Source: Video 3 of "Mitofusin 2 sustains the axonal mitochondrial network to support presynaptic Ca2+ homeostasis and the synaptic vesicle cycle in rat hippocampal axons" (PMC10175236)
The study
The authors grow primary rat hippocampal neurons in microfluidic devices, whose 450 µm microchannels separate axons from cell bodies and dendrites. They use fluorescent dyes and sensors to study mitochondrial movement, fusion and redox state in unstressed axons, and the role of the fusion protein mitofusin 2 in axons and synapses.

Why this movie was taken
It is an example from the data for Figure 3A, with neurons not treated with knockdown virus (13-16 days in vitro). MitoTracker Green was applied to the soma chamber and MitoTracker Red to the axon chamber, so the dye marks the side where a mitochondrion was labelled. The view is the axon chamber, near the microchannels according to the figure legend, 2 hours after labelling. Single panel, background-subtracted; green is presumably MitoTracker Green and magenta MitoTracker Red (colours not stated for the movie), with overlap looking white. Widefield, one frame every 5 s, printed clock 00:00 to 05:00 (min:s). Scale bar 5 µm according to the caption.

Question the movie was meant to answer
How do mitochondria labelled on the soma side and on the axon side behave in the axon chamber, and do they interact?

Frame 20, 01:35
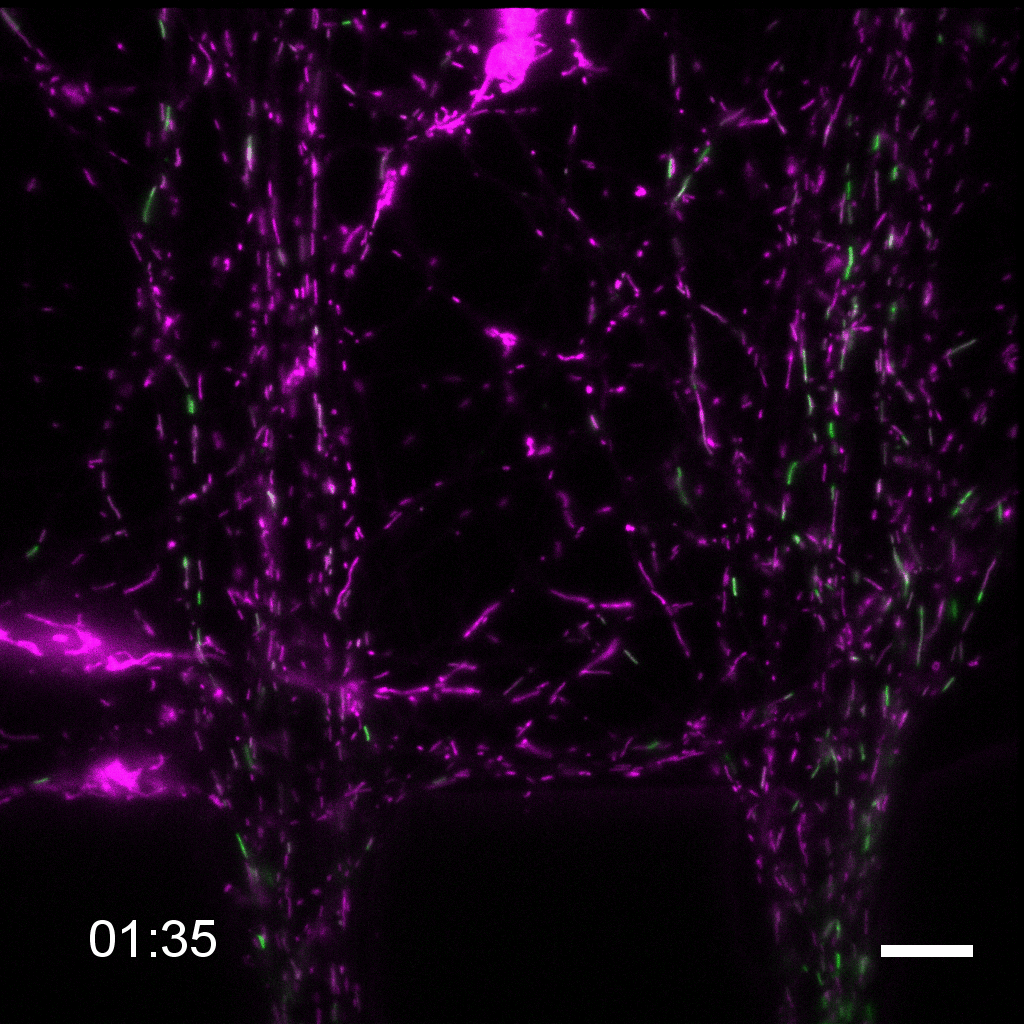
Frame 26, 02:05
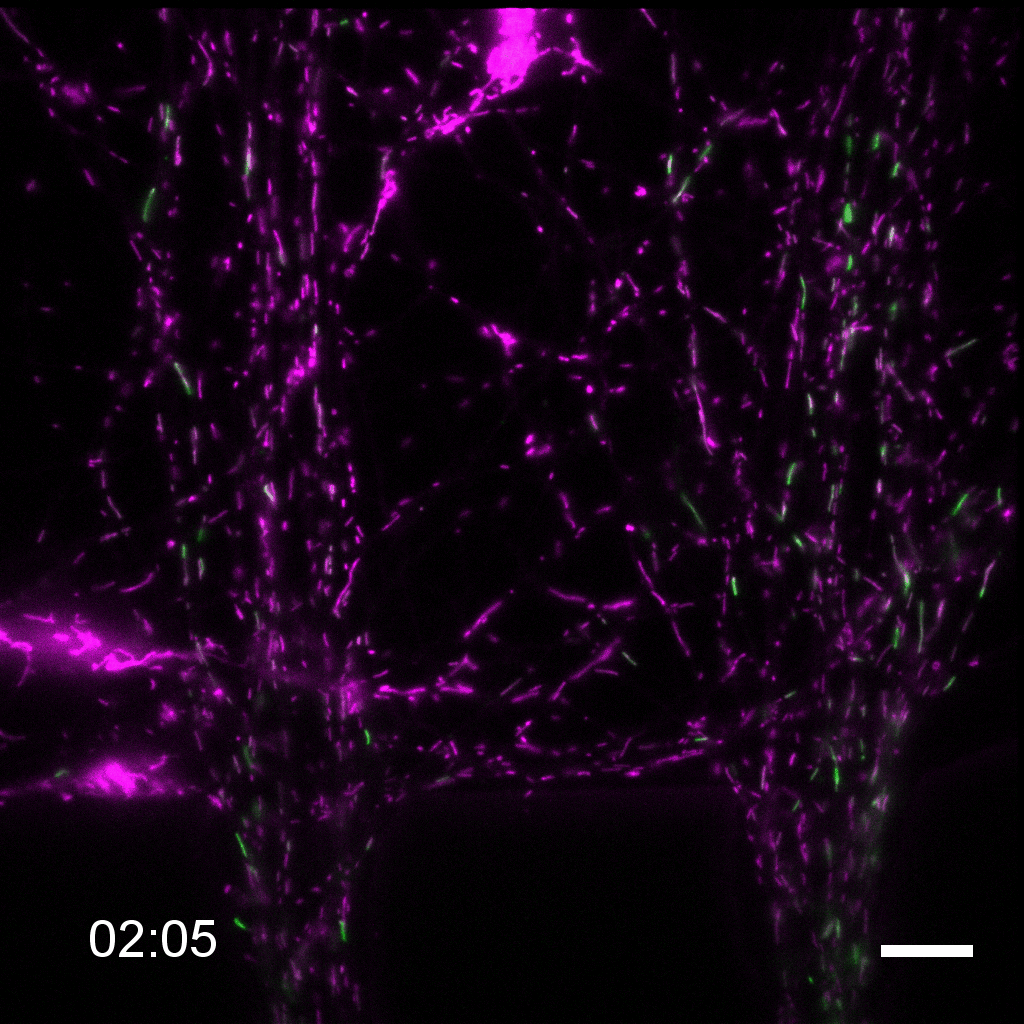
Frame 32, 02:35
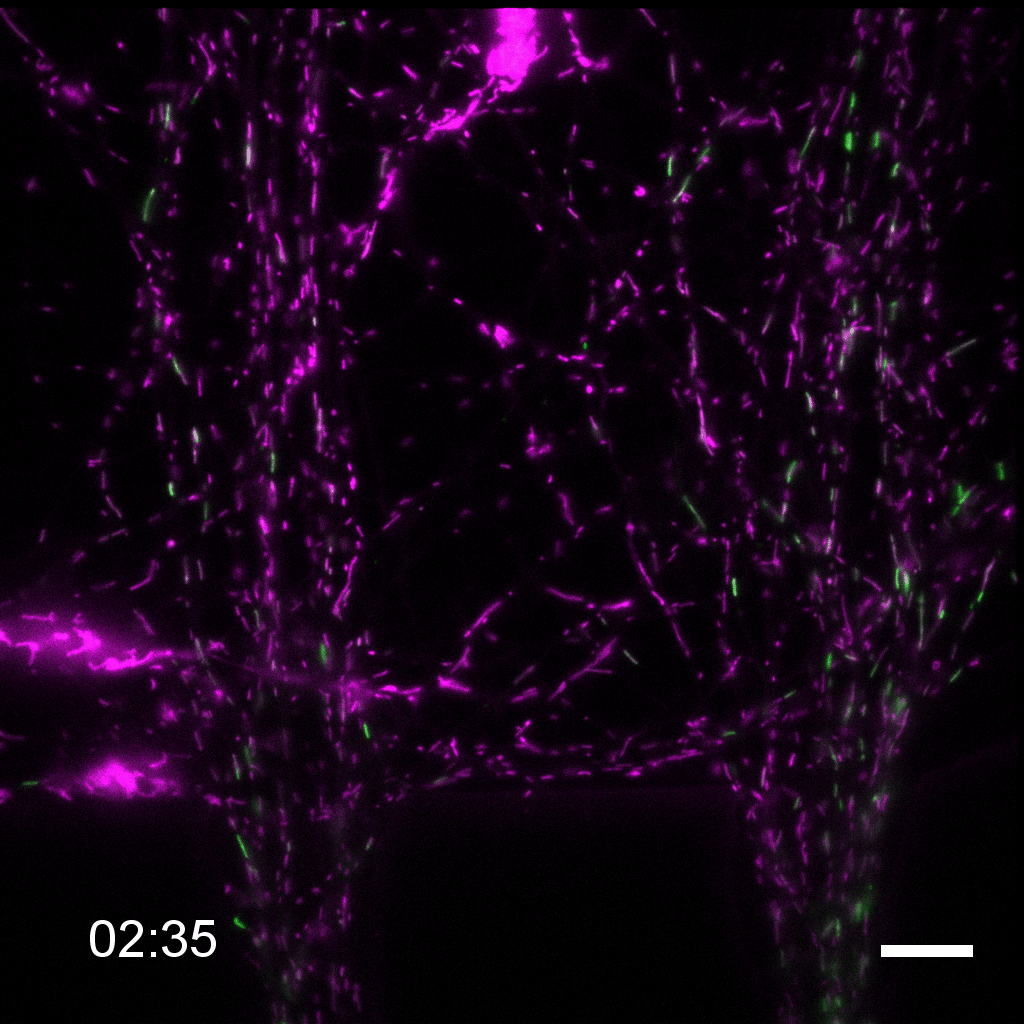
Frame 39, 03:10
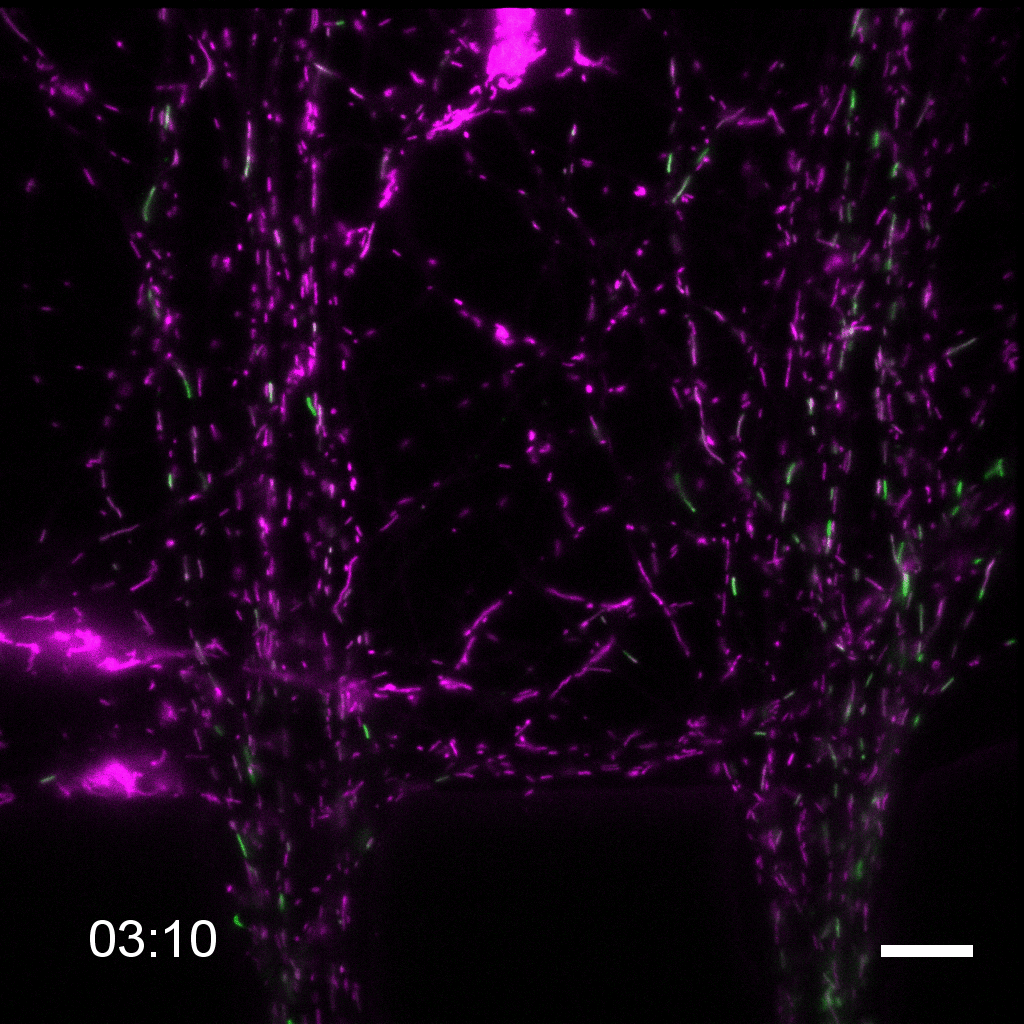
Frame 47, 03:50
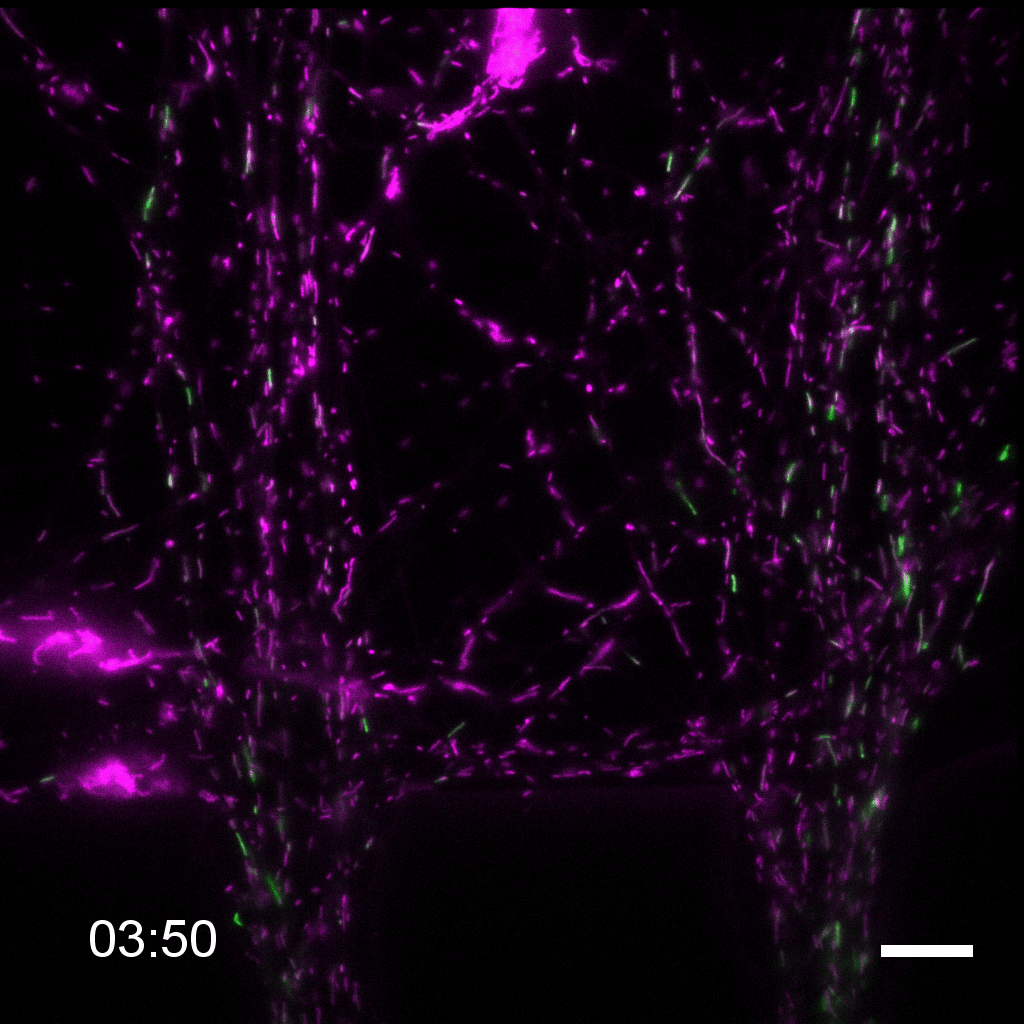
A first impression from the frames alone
Several soma-labelled mitochondria use the same two stopping places, and a vacated place is refilled. Seen: a MitoTracker Green-rich mitochondrion parked at the inner level from 00:00 leaves about 02:00-02:15 and stops at the outer level by 02:30, where it stays to the end. A second soma-labelled mitochondrion beside it leaves within tens of seconds and stops at almost the same outer level. About two minutes later a tiny carrier, creeping outward from near the channel mouth since about 02:50, halts near the vacated inner place by 04:40. A rod returning toward the channel also lingers near the outer level (04:30-04:40) and reaches the inner level at 05:00. Residents stay throughout. Known: syntaphilin anchoring, calcium-sensitive Miro and boutons can set stopping places. Inference: pauses may be fixed by places shared across neighbouring axons, with near-synchronous release, and not be random motor failures. Chance alignment in a crowded bundle is possible.

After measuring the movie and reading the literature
Two mitochondria pause at similar levels; rule unproven
On two neighbouring axon lines, two of five tracked mitochondria paused at the same two levels, but the other three did not make a full pause, other pauses fell elsewhere, and neither shared levels nor a preference for resident mitochondria beat chance.

Mitochondria arriving from the cell body run along axons, stop, and sometimes start again. The first reader proposed that two stopping places are shared by neighbouring axons, and that a vacated place is refilled.

The tests this claim needs came out against it. Two of five tracked carriers pause for at least 15 s at both levels; the other three make no such pause. Of six pause bouts, four lie at the two levels and two lie 13-15 px away. Carrier occupancy of the two lines is not significantly aligned (p 0.20). Across the movie, 63 automatic pauses give 11 laterally aligned pairs within 12 px against 8.3 after shuffling (p 0.31; p 0.09 at 20 px), although the same test detects partners planted on 15% of pauses. A rare real site could be missed. Bouton, calcium and syntaphilin tests cannot be run on this movie.

What is seen is a narrower version of the description. On the left line a green-rich mitochondrion sits beside a resident for two minutes, leaves at 02:05 and stops further out at about 02:40; it shifts outward again at about 04:00. On the next line a second one visits the same inner level for 15-20 s, leaves at 02:15, pauses once on the way and settles within about 5 px of the first one's outer level by 03:15. A small carrier later slows into the vacated place but is still creeping at the end, so the refill is one incomplete event. The returning rod slows at the outer level and crosses the inner one. A carrier the first reader missed runs through the outer level. The two-level match would be unlikely for random stops (about 2% within 10 px), but this pair was picked from a crowded field.

I first favoured residents as the cause. Counting does not establish it: three of six pauses are on a resident, or five of six within 5 px (p 0.29 and 0.12); the pooled excess of red under pauses disappears within tracks. What sets each pause is therefore untested. The second carrier's overlap left no lasting green in the resident.

The paper's Figures 1-4 report speeds, pauses as a break in tracks, redox state and dye overlap, not where pauses fall. Pausing near stationary mitochondria is known in zebrafish axons (PMC6579510), and repeated pausing at one place with others passing is known for worm vesicles (PMC7873188). The remainder, a match across axons, rests on two carriers on one pair of lines, which may even be branches of one axon.

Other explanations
1. Fixed pause places within one axon (resident roadblock, bouton, microtubule end): about 12% as the explanation of both levels. For: C slows into A's vacated place; resident numbers lean this way. Against: n = 1 refill, halt incomplete; 3-5 of 6 pauses on or near residents is not above chance; B1 and the rod pass.
2. Levels shared across neighbouring axons, with coupled release: about 5%. For: outer levels within about 5 px; departures at f26 and f28. Against: only 2 of 5 carriers; B2's 'release' ends a 15-20 s visit; occupancy and field tests null.
3. Fusion or dye transfer causing the stops: about 3%. B's resident green is 26-28 before and 27.5-28.3 after B2, so no lasting transfer is seen. A's resident has no baseline before A; C's overlap is unresolved at the end.
4. Drift or splicing: excluded for the large moves.
5. A and B could be branches of one axon, since the lines meet or cross near y 640-660; not excluded, and it would further weaken 'across axons'.

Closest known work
Nearest: PMC6579510 (opened; zebrafish sensory axons): mitochondria near a second, stationary one are more likely to pause; it can act as a roadblock. Same type of behaviour; differs in vivo, faster sampling, no cross-axon comparison. Our data neither confirm nor refute it.
PMC7873188 (opened; worm synaptic vesicle precursors): successive cargoes pause at the same place, assigned to microtubule ends, while others traverse it. Same: pass-through beside pausing; differs: cargo and species, many events per site.
PMC4749546 (opened; retinal dendrites): mitochondria settle at synapses and branch points; motile ones alternate runs and pauses.
Title/abstract only: PMC4865487, PMC5286383, PMC4930613 (hippocampal transport, Miro1 positioning, syntaphilin anchoring). One search for alignment in neighbouring axons gave only PMC7355040 (abstract; static alignment between photoreceptors).
Left as new: at most the unproven cross-axon match (2 carriers, one pair of lines).

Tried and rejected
Rejected as shown: 'pauses occur at residents'. My first version leaned on it; the counted test gave 3 of 6 (p 0.29) or 5 of 6 within 5 px (p 0.12), and the pooled field effect (p 0.002) vanished within tracks (p 0.61). Lateral red controls (12-22) only show that pauses lie on labelled axons. Rejected: lasting dye transfer from B2's visit. Limits: a check uses hand-entered tracks, starts A at f20, and its residents near y 470 may include A; the automatic tracker breaks fast tracks in the crowded right bundle.

